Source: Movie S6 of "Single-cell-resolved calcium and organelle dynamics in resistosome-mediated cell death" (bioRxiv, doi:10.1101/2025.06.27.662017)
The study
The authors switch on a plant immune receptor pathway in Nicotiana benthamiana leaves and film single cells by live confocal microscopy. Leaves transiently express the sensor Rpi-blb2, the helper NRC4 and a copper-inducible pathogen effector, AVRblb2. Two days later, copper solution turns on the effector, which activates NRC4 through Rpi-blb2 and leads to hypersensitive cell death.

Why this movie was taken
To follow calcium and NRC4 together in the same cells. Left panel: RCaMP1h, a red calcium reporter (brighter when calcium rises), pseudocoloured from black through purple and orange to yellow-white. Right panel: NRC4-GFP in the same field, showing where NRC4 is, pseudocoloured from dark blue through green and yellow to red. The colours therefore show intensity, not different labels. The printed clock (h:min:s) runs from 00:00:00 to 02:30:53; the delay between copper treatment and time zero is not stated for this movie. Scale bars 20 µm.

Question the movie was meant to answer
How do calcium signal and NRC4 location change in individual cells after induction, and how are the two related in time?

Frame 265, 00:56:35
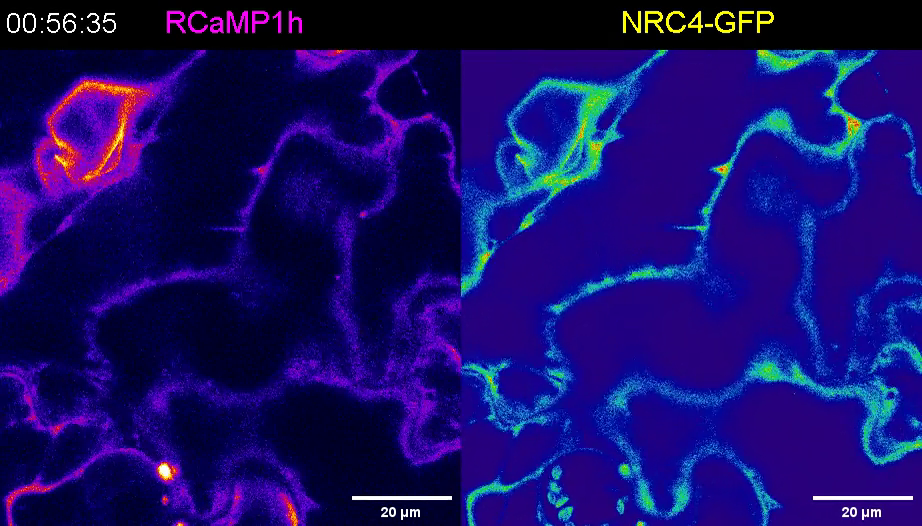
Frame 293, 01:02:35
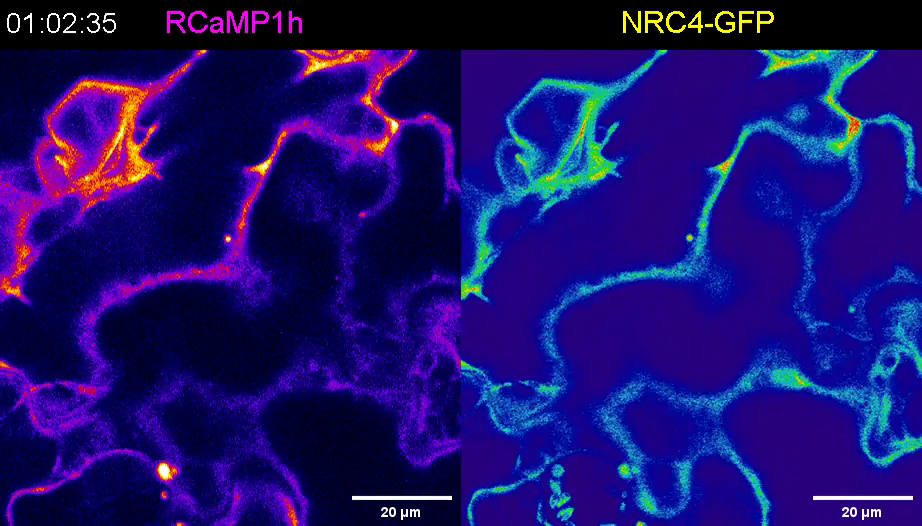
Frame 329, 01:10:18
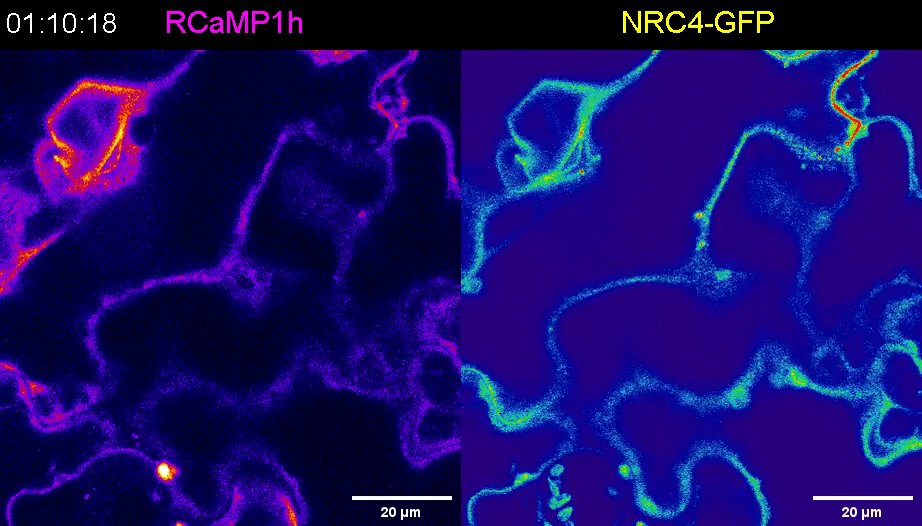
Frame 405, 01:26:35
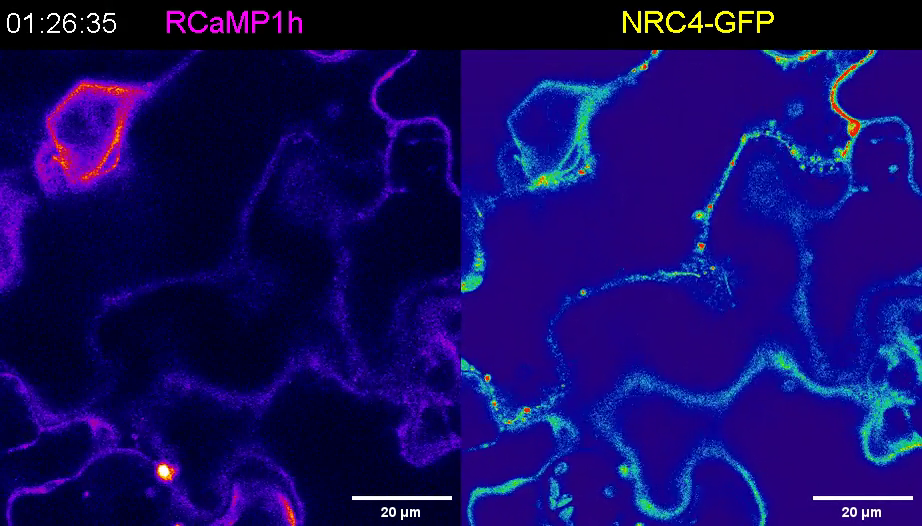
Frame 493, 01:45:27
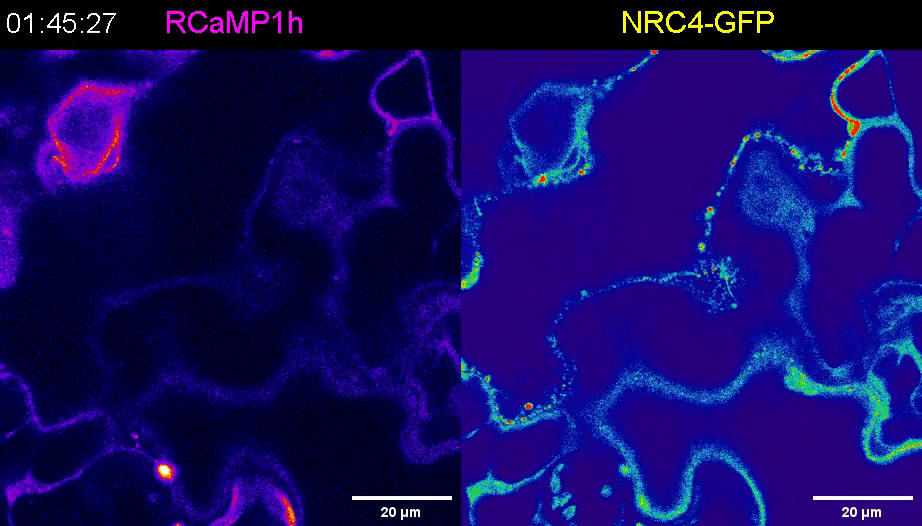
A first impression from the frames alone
NRC4 takes two different forms in one cell: a smooth line first, then separate dots elsewhere. Frames: NRC4-GFP sharpens into a continuous line on one wall at about 01:03-01:05, during the RCaMP1h rise. Fixed dots appear on the rest of the border only from about 01:08. The line stays while dots form right beside it. Known: activated NRC helpers have been described as membrane-associated oligomers and puncta. Inference: a dispersed membrane state may be the early, calcium-linked form, and visible puncta a later clustered product. The line was assigned to the upper cell only from indirect evidence.

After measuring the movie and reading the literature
Immune protein coats one wall, dots elsewhere
In one dying leaf cell (1 of 1 that could be judged), the immune protein NRC4 brightens into a line along one stretch of the cell edge during a calcium surge and stays largely a line for over 20 minutes, while other stretches of the same cell's edge later form separate dots; the paper already plots the line and the order of events, and the cause of the difference is untested.

What could not be tested comes first: nothing here shows whether the line and the dots are different assemblies. The video is colour-mapped, single-plane and partly near saturation, and the finding rests on one cell.

Plant helper receptors such as NRC4 move to the plasma membrane when activated and there form calcium-permeable complexes. The first reader noticed that in one cell NRC4-GFP became a smooth line on one wall and dots elsewhere, and proposed an early dispersed state followed by clusters.

The observation holds in this cell. Of four stretches of its edge, one became a line and three gained dots. Along 16 um of the upper-right wall, NRC4 rose above baseline at 61.3 min, the minute of the RCaMP peak, and reached a plateau by 65-66 min while calcium fell. The band narrowed to about 1.1 um and stayed nearly continuous to 87 min. Shoulder dots appeared from about 68-70 min and mostly stayed in place.

Which cell owns the line can be settled. At the three-cell corner it follows the upper cell's outline. The neighbour's moving cytoplasm lies to one side of it. When the upper cell collapses, pieces of the line retract with it by about 1-1.6 um while the neighbour remains.

The two-form interpretation is open. The left border also thins and smooths before forming dots, but it does not brighten, and the lower-left border shows neither change. The line's fine texture is fixed from about 65 min, and gaps open after about 87 min. I lean, at 50%, towards one process in which regional density decides whether the eye sees a line or dots. Against this, simulated random dots were rougher than the line at every density tried, and the line is no rougher than the neighbour's plain cytoplasm, as an even layer would be. Compressed colours weaken that test. Viewing angle contributes but does not explain the left border.

Five other movies were opened. Two show edge-on walls clearly enough to judge, and neither shows a comparable line.

The source paper has the core. Fig. 3C-D and S4B use this very wall and mark enrichment before puncta, and the text draws the same conclusion. What I did not find in the passages and figures read is that the measured wall largely stays a line while dots arise elsewhere in the cell. That is a small nuance about the wording 'coalesced into puncta'. Uneven recruitment among walls is a hint from one cell, to be tested with raw data, z-stacks and more cells.

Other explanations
1. Two distinct states: an even membrane layer, and later clusters. For: very low roughness, long persistence, line about 5-6 min before shoulder dots. Against: the line outlasts the calcium signal by over 20 min and its texture is fixed; no assembly or channel measurement exists here. 30%.
2. Viewing angle alone: steep wall edge-on, shoulder tilted. For: the shoulder is a broad tilted sheet. Against: the left border narrows to the same 6 px yet forms dots and never brightens. 15% as the whole explanation; likely a contributor.
3. The line belongs to the upper-right neighbour: against it are corner geometry, displaced cytoplasm and retraction with the upper cell. Under 3%.
4. Two overlapping cytoplasmic layers: RCaMP separates from the line and falls while NRC4 stays high. Under 2%.
5. Focus or drift: drift is negligible, but a one-step rise at frame 303 (0.65 to 0.79) could include a small focus or cytoplasm change; the rise had begun earlier. Under 3%.

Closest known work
Nearest: source preprint 10.1101/2025.06.27.662017 (opened). Same movie, wall, order and interpretation. Left as new: only the comparison between stretches of one cell's edge.
PMC9975940 (opened at puncta passages): activated NRC2 moves from cytoplasm to membrane-associated puncta described as uniformly distributed over the membrane; no earlier smooth layer in the passages read.
PMC10410763 (opened at puncta passages): NRG1 puncta at the plasma membrane; summarises NRC4 puncta mainly at the extrahaustorial membrane, a precedent for NRC4 favouring one membrane domain, though around a pathogen; no calcium timing in the passages read.
PMC9975942 (search listing only): NRC oligomerization after activation.
The 2021 NRC4 localization paper was searched for by title and not returned.

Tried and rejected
Neighbour ownership, overlapping cytoplasm, drift and repeated frames were tested and rejected. The bead simulation went against dense dots but is not decisive, because the colour scale compresses bright values. The dot detector cannot report on structure inside the line. The lower-left border is shared with an unresponsive cell, so its unchanged width is hard to interpret, but it gives no support for a smooth stage. The comparison movies were judged by eye.

